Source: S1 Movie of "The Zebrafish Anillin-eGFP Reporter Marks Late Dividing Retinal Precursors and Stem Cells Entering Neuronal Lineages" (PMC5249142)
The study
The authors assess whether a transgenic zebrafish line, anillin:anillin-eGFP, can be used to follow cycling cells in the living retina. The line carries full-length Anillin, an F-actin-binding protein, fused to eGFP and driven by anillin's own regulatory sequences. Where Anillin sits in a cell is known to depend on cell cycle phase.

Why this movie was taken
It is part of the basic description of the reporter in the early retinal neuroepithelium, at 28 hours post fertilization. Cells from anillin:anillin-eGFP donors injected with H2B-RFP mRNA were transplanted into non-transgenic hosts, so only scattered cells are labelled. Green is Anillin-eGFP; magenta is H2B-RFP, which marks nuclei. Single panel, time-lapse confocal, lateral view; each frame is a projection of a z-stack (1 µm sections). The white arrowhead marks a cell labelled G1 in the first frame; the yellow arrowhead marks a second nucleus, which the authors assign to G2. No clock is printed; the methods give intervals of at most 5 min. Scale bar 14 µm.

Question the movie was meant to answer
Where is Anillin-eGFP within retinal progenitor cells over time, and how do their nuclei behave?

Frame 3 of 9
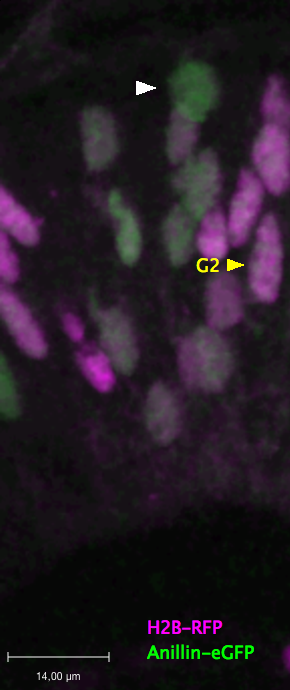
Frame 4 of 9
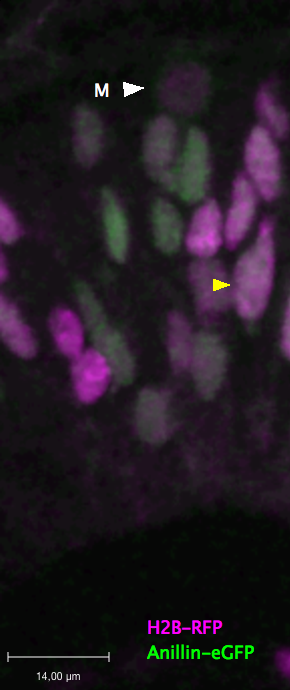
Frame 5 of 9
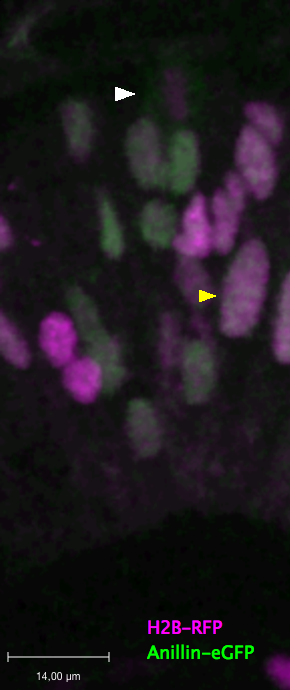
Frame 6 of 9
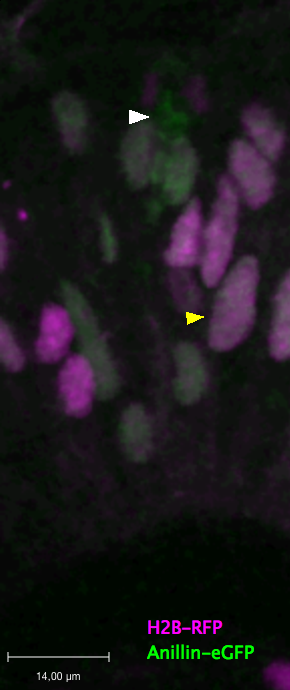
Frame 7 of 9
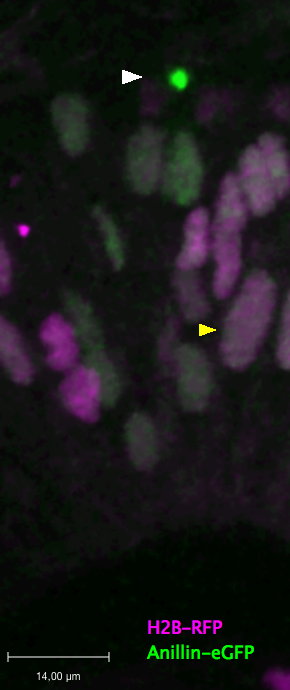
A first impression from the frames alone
The nucleus labelled G2 moves steadily basally, against the expected G2 direction, and slides past a neighbour. Seen: the nucleus sinks about 2 µm per frame at a nearly constant rate (slower in the last step), about 12 µm in total, and never moves apically. The deepest Anillin-positive nucleus sinks only about 4–5 µm, and the bright H2B-RFP-rich nucleus just apical to it hardly changes depth in frames 4–8, so uniform tissue drift cannot explain the whole movement. It also becomes a large smooth oval. Known: retinal nuclei move rapidly apically in G2 and move slowly, largely passively, earlier in the cycle. Inference: it may be in S or G1, or the wait before apical migration may allow sustained basal displacement by nuclei returning from the apical side. A steady one-way path is not what independent random steps would most simply predict.

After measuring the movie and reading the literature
Nucleus labelled G2 sinks; its phase is unproven
In a living fish retina, one nucleus labelled as preparing to divide sinks steadily away from the dividing surface for half an hour, about a third of which is the tissue itself shifting; the authors already state the movement, and the movie cannot show which cell cycle phase the nucleus is really in.

First, what cannot be done: the movie has no PCNA reporter, no 3D stack and no division of the marked nucleus. Its cell cycle phase, and any force moving it, are therefore untested.

Retinal progenitor nuclei shuttle between the apical surface, where they divide, and deeper positions; in late G2 they normally run apically. The first reader noticed that a nucleus labelled G2 sinks instead.

The sinking is real for this one nucleus. Between frames 3 and 9 it moves 11.4 µm basally, six of six steps. Figure 1C supplies the clock, 5 min per frame, so this takes 30 min. Part is tissue shift: the lens edge moves 4.0 µm and two deep Anillin-positive nuclei 4.7-4.8 µm, whereas the apical midbody does not sink. Measured from the lens edge, all six steps remain basal, 7.2 µm in total; against the mid-depth nucleus one step of six is slightly apical. It passes one dim magenta neighbour, while a bright neighbour barely changes depth. The late slowdown is mostly drift.

Does this contradict G2? There is reason to doubt the labels: one of the two is untenable, because the white-arrow "G1" nucleus is in prometaphase within 15 min. The yellow nucleus is also dimmer in Anillin than the white one in frame 3. But my follow-up measurements went against a simple exchange of labels. The yellow nucleus is the largest of 10, 11 and 12 scored nuclei in frames 5, 8 and 9, has the highest summed Anillin in each, and ranks fourth or fifth in mean Anillin. That suits S or early G2 better than G1, although the abrupt size gain in frames 3-5 may be tilt or stack capture. I put not-G2 at about 60%, with S favoured, and leave the phase open. G2 before the final apical run would not conflict with known behaviour.

The movement is otherwise ordinary. PMC2791877 reports stochastic movement for most of the cycle and rare basal runs, faster and shorter than this one. PMC7538155 describes slow basal drift; its diffusion constants make 7.2 µm roughly 2-3 standard deviations, for a nucleus chosen by the authors. One six-step track cannot separate directed from random motion. S2 cannot test repetition.

Finally, the S1 legend already says that this nucleus, "in G2", "migrates towards the basal surface". What remains is a measured drift share and a caution about the labels, not a new phenomenon.

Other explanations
1. Early G2 nucleus before its apical run, label right: about 35%. For: size, summed Anillin; apical runs last only 5-30 min and start at varied depths (PMC2791877), so earlier G2 may move otherwise. Against: no division seen, unreliable companion label.
2. G1, labels exchanged: about 15%. For: basal direction, bad white label. Against: largest nucleus, high summed Anillin. (S phase takes about 45%; about 5% is left for a tracking error.)
3. Drift or focus alone: about 3%. Drift explains 4.0 of 11.4 µm; 7.2 µm remains, 6 of 6 steps.
4. Identity swap at 3-4 creates the run: about 5%. Frames 5-9 alone give 7.6 µm raw (about 4.5 µm after lens-edge correction).
5. Mechanism, random walk versus directed: undecided. With published D of 0.09-0.17 µm2/min, the 30 min sd is about 2.3-3.2 µm, so 7.2 µm is roughly 2-3 sd, in one nucleus the authors picked. Those D values come from population profiles, so this is a rough scale. Mean-square-displacement analysis on six steps has no power.
6. Pushed by returning nuclei: untested; PMC7538155 found little kinetic transfer between neighbours.
Rivals 1-2 concern phase, 3-4 tracking, 5-6 mechanism; they overlap and are not one sum.

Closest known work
PMC2791877 (opened at passages), nearest: zebrafish retina, H2B-RFP, from 28-32 hpf, 2 or 5 min sampling. Same tissue, stage, marker. Motion stochastic for about 90% of the cycle; persistent basal runs infrequent, 7 +/- 2 min, 18 +/- 8 µm, usually after division; persistent apical runs in G2. Differs: here one nucleus, 30 min, 0.24 µm/min after drift correction, against about 2.6 µm/min from those averages.
PMC7538155 (opened at passages): 3D population tracking; motion highly variable for most of the cycle, slow net basal drift, crowding and diffusion model.
PMC4309187 (not opened; opening text): review of crowding and basalward G1 movement.
PMC5249142 (source, opened): states this nucleus moves basally.
Left as new: only the measured rate and drift share, and the inconsistency of the white label.

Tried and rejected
Drift alone: rejected (6 of 6 corrected steps basal), though it supplies over a third of the travel. Near-constant speed then slowing: the slowing largely goes with drift. Exchanged labels: weakened by size and summed Anillin. Growth: not accepted, gain confined to frames 3-5. Extending to frames 1-2: overlapping nuclei. Narrow upper nucleus as reference: its mask becomes two nuclei from frame 6. S2 replication: first script failed, second unreliable.

